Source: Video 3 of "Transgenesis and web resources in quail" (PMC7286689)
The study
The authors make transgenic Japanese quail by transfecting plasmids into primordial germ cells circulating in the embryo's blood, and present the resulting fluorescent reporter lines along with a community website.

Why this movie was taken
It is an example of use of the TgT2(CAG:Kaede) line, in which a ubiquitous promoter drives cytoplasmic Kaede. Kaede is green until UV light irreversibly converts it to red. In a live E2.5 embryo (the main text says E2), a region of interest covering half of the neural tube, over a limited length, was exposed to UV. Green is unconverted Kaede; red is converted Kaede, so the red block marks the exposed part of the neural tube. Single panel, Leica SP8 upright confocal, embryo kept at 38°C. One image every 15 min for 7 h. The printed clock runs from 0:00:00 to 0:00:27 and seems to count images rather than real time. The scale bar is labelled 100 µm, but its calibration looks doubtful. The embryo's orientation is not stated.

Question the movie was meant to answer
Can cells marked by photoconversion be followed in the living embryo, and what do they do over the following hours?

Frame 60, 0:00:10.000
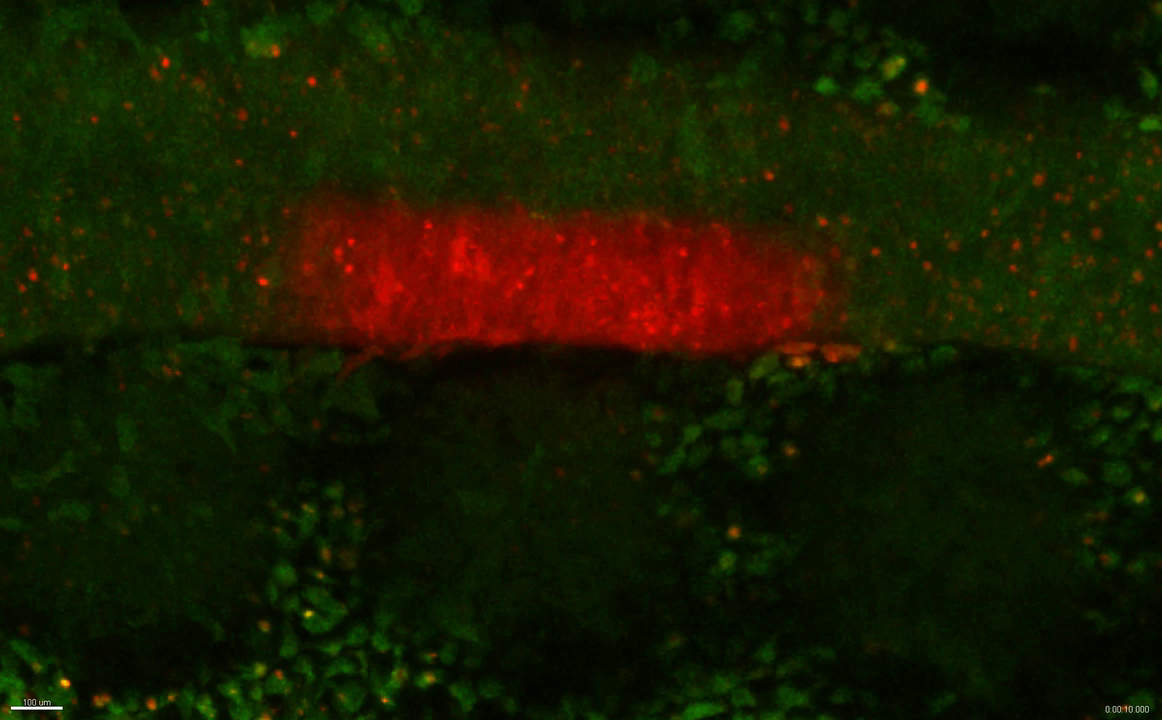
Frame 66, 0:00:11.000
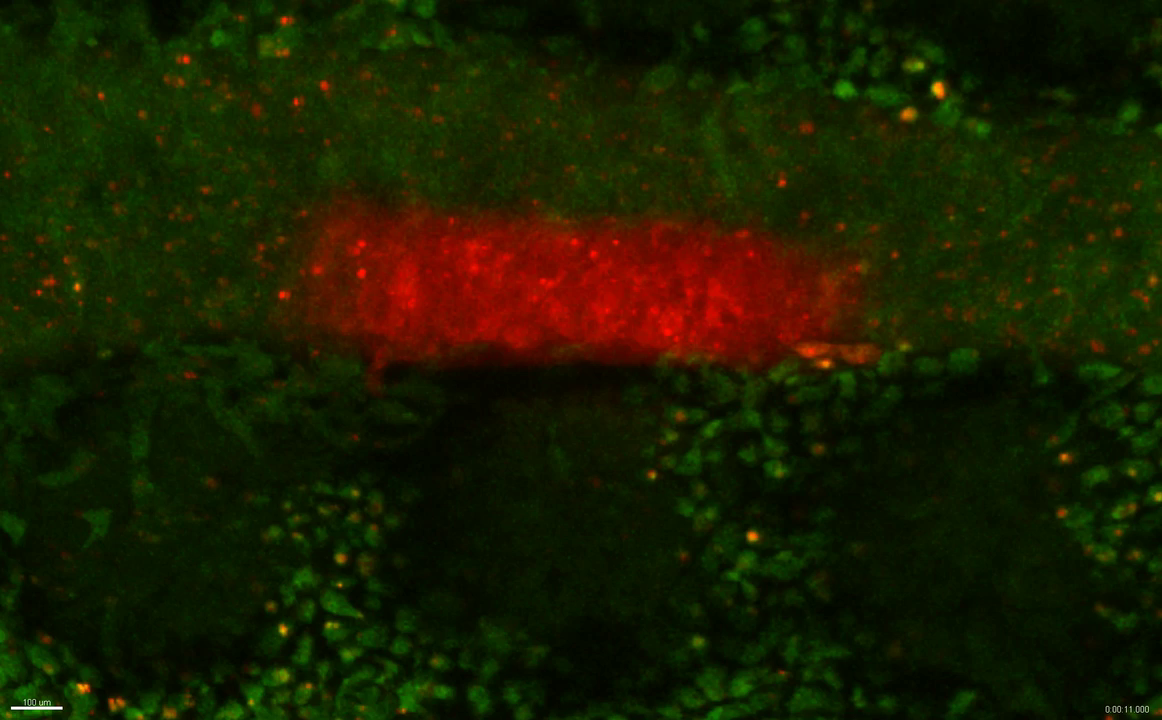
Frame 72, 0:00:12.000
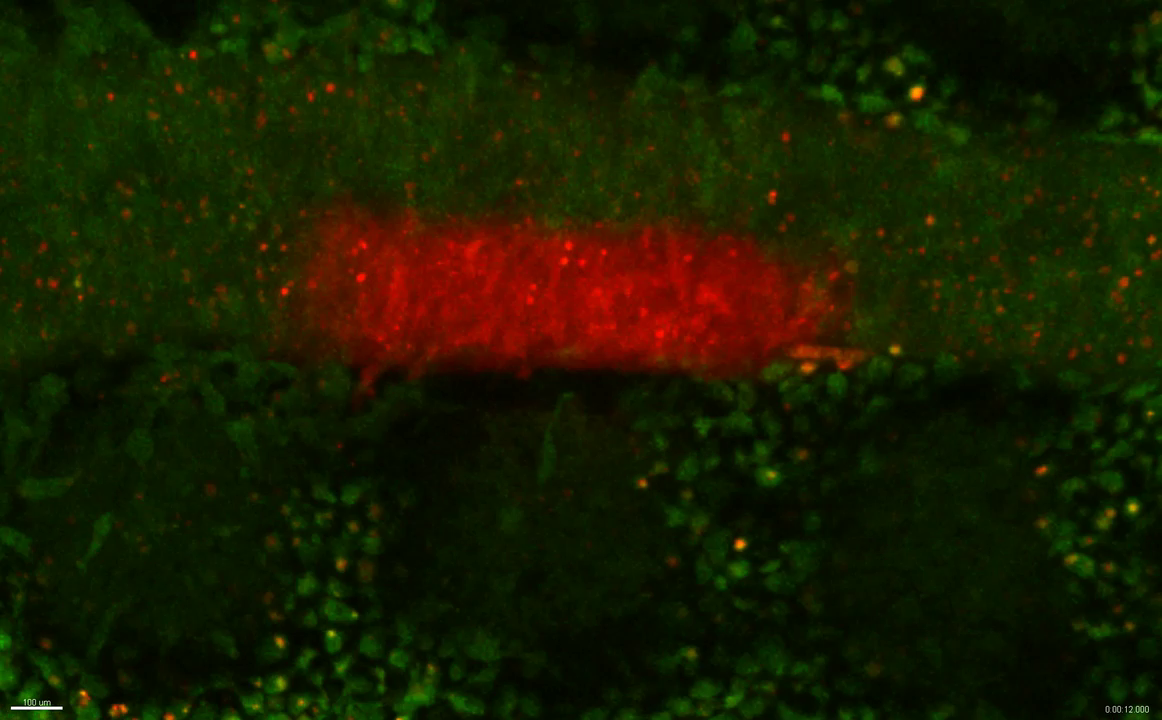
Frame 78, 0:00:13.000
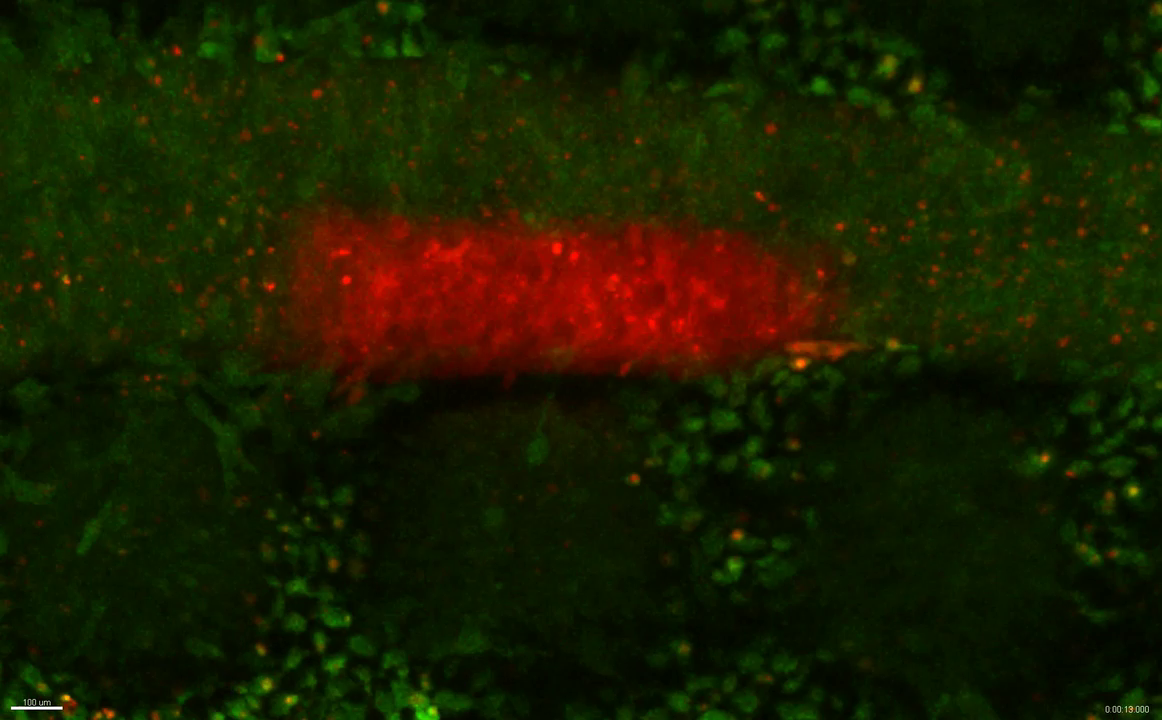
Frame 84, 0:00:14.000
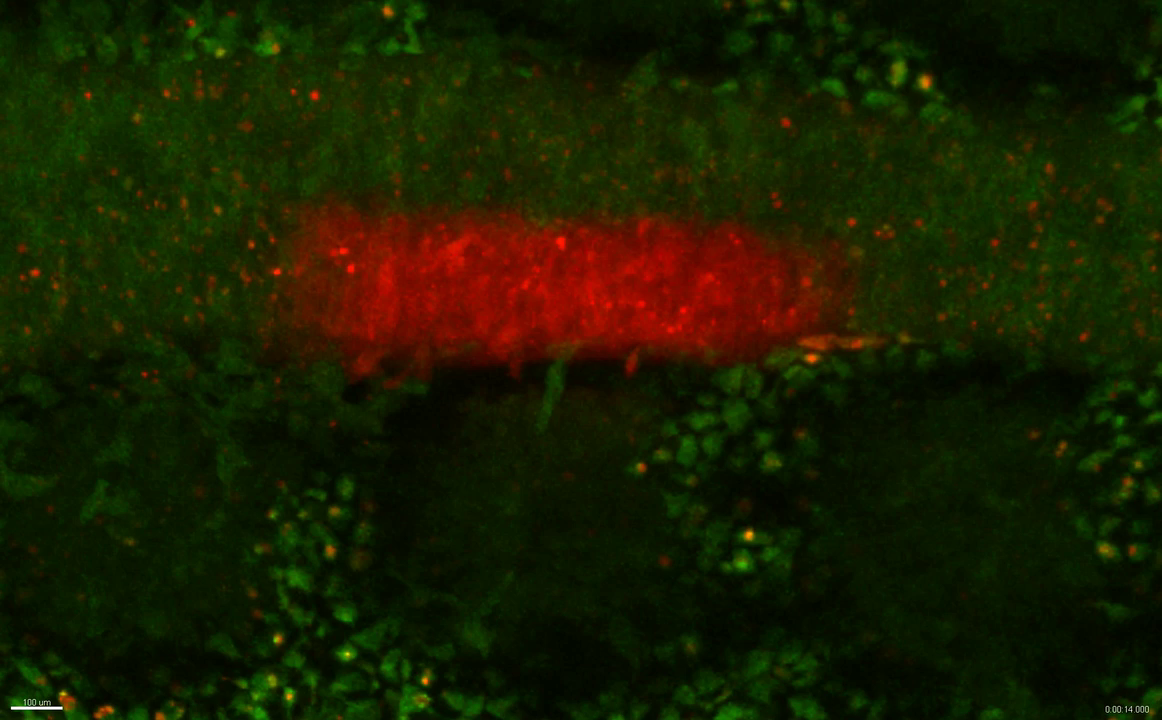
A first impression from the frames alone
Marked cells leave as a connected cluster into an intersomitic gap, after about two and a half hours with no clear exit. Frames: the basal edge is smooth at the start. A branched marked process appears at frame 60, becomes a blunt foot by 108, a lumpy cluster at 120-138, and a mesh of marked cells beyond the edge by 159-164. A dark cleft separates much of the mesh from the epithelium, and a compact cell leads with a faint strand ahead of it. Established: trunk crest delaminates from the dorsal tube, and some early cells use clefts between somites. Inference: this is the onset of crest emigration at this level, with cells leaving as a linked group rather than singly. The block corner happens to lie at the gap, focus drifts, and some cells may already have lain on the tube when converted.

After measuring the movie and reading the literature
Red-marked crest cells gather beside one somite gap
In one living quail embryo, red-marked cells poke out of the neural tube within the first hour and by seven hours gather mostly beside one of two gaps between somites; the paper already points arrows at them, and early travel through such gaps is known.

What could not be tested comes first. Nothing was stained, depth is unknown, and there is one embryo with one marked block. So crest identity, attraction to the gap and any physical link between the cells remain inference.

Trunk neural crest cells loosen from the dorsal neural tube and crawl out beside the somites. Here one half of a short length of tube was turned red, so red cells outside its edge probably came from that patch.

The sighting is largely real. Across 28 images taken 15 minutes apart, red area outside the tube at the left gap grows from 66-580 pixels in the first nine images to 2018-3926 in the last eight, reaching nearly 80 pixels out. In 8 of 8 late images it exceeds the area over the middle somite and at the second gap. A dark cleft appears behind the mesh.

Two parts of the first description fail. There is no quiet first two and a half hours: thin red processes stick out at that corner by 30-60 minutes, drop from view and return. And a group exit is not shown. The mesh builds up from separate processes and bodies, is one touching piece in 5 of 8 late images and two in the other 3, and single red stalks emerge over the somite.

The first reader missed unmarked neighbours: from the start a green reticular network lies along the left somite and at this gap, and green cells share the window with the red mesh. I first took this for a wave of emigration moving from left to right. Counts of green bodies over the somites partly fit (46, 11 and 17 early; 52, 25 and 47 late), but the front in the groove did not advance in the image (correlation -0.13). I withdraw the moving wave and keep only that the left looks more populated from the start.

Gap preference is suggestive at best. Both block ends lie near gaps, the groove offers more room there, and focus wanders: bright cells fade as red area grows (-0.44), and red area falls between some late images. Shape changes over successive images argue that it is not all focus.

The source paper already reports the event. Its text says crest leaves the tube, and Figure 3H-I puts arrowheads on this mesh and at the other gap. Early travel between somites is stated for chicken and mouse; contact-dependent trunk crest movement is known in zebrafish. Videos 2 and 4 cannot test it. This is a good illustration of known behaviour.

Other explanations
1. Focus drift reveals cells already outside at time zero (about 15% as main cause; a part is very likely). For: bright honeycomb cells fall from 7-13% of the area (images 0-3) to 1-3% (images 24-27) and anticorrelate with marked area (Spearman -0.44, p=0.018), though both trend with time; image-to-image changes show no clear link (0.30, p=0.13). Processes vanish and return, and marked area falls as well as rises (3270 to 2018 to 3926 to 2517 px in images 23, 25, 26, 27). Against: bodies change shape and advance over frames 112-164.

2. Block-corner effect on where cells are seen (about 20%, not excluded). Both block ends lie near gaps. In part against: the right corner has less area in 8 of 8 late images. 

3. Exit as a truly linked group (about 10%). For: one component in 5 of 8 late images. Against: two in 3 of 8; stepwise assembly; single stalks elsewhere.

4. Free room in the groove rather than guidance (about 35% as part of the cause). Red bodies sit flat on the edge over the somite at frames 136-164.

5. Non-crest cells converted along with the tube (about 7%). No marker excludes them.

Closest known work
Nearest: PMC7286689 (source, opened): same cells, same movie, arrowhead on the mesh. Left as new: only the earlier onset of processes, the uneven area along the edge and the unmarked neighbours, in one embryo.

PMC2886003 (opened at passages): snake; states that intersomitic migration 'has been observed for chicken as an early event in the first delaminating cells'. Same route; fixed, DiI-labelled tissue.

PMC4233049 (opened at passages): mouse; ventral crest first goes through the intersomitic space, then the anterior somite. Same route; no live exit.

PMC4893160 (opened at passages): zebrafish trunk crest moves in chains with leaders and needs contact; cites chick live imaging (Kasemeier-Kulesa 2005; Krull 1997; neither opened) of streams with close cell-cell interaction. Here no chain or leader was established.

PMC5662599 (opened at passages): avian trunk crest delaminating in explants; polarity, not gap choice.

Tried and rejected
Left-to-right wave as a seen event: withdrawn; the groove front did not advance in the image (rho -0.13, p=0.52). Fixed-threshold edge kymograph: sampled the wrong rows, discarded. First area count: distant orange specks spoiled its extent measure, replaced by components anchored near a fitted edge. Network-fraction count: mixes reticular and honeycomb cells, not used for timing. The mid-somite edge finder in a check jumps in about seven images (13-19), which were ignored. Bleed-through: rejected by colour. Videos 2 and 4: no usable test. Videos 1 and 5 not opened (1x whole-embryo view; fixed E6 wing).

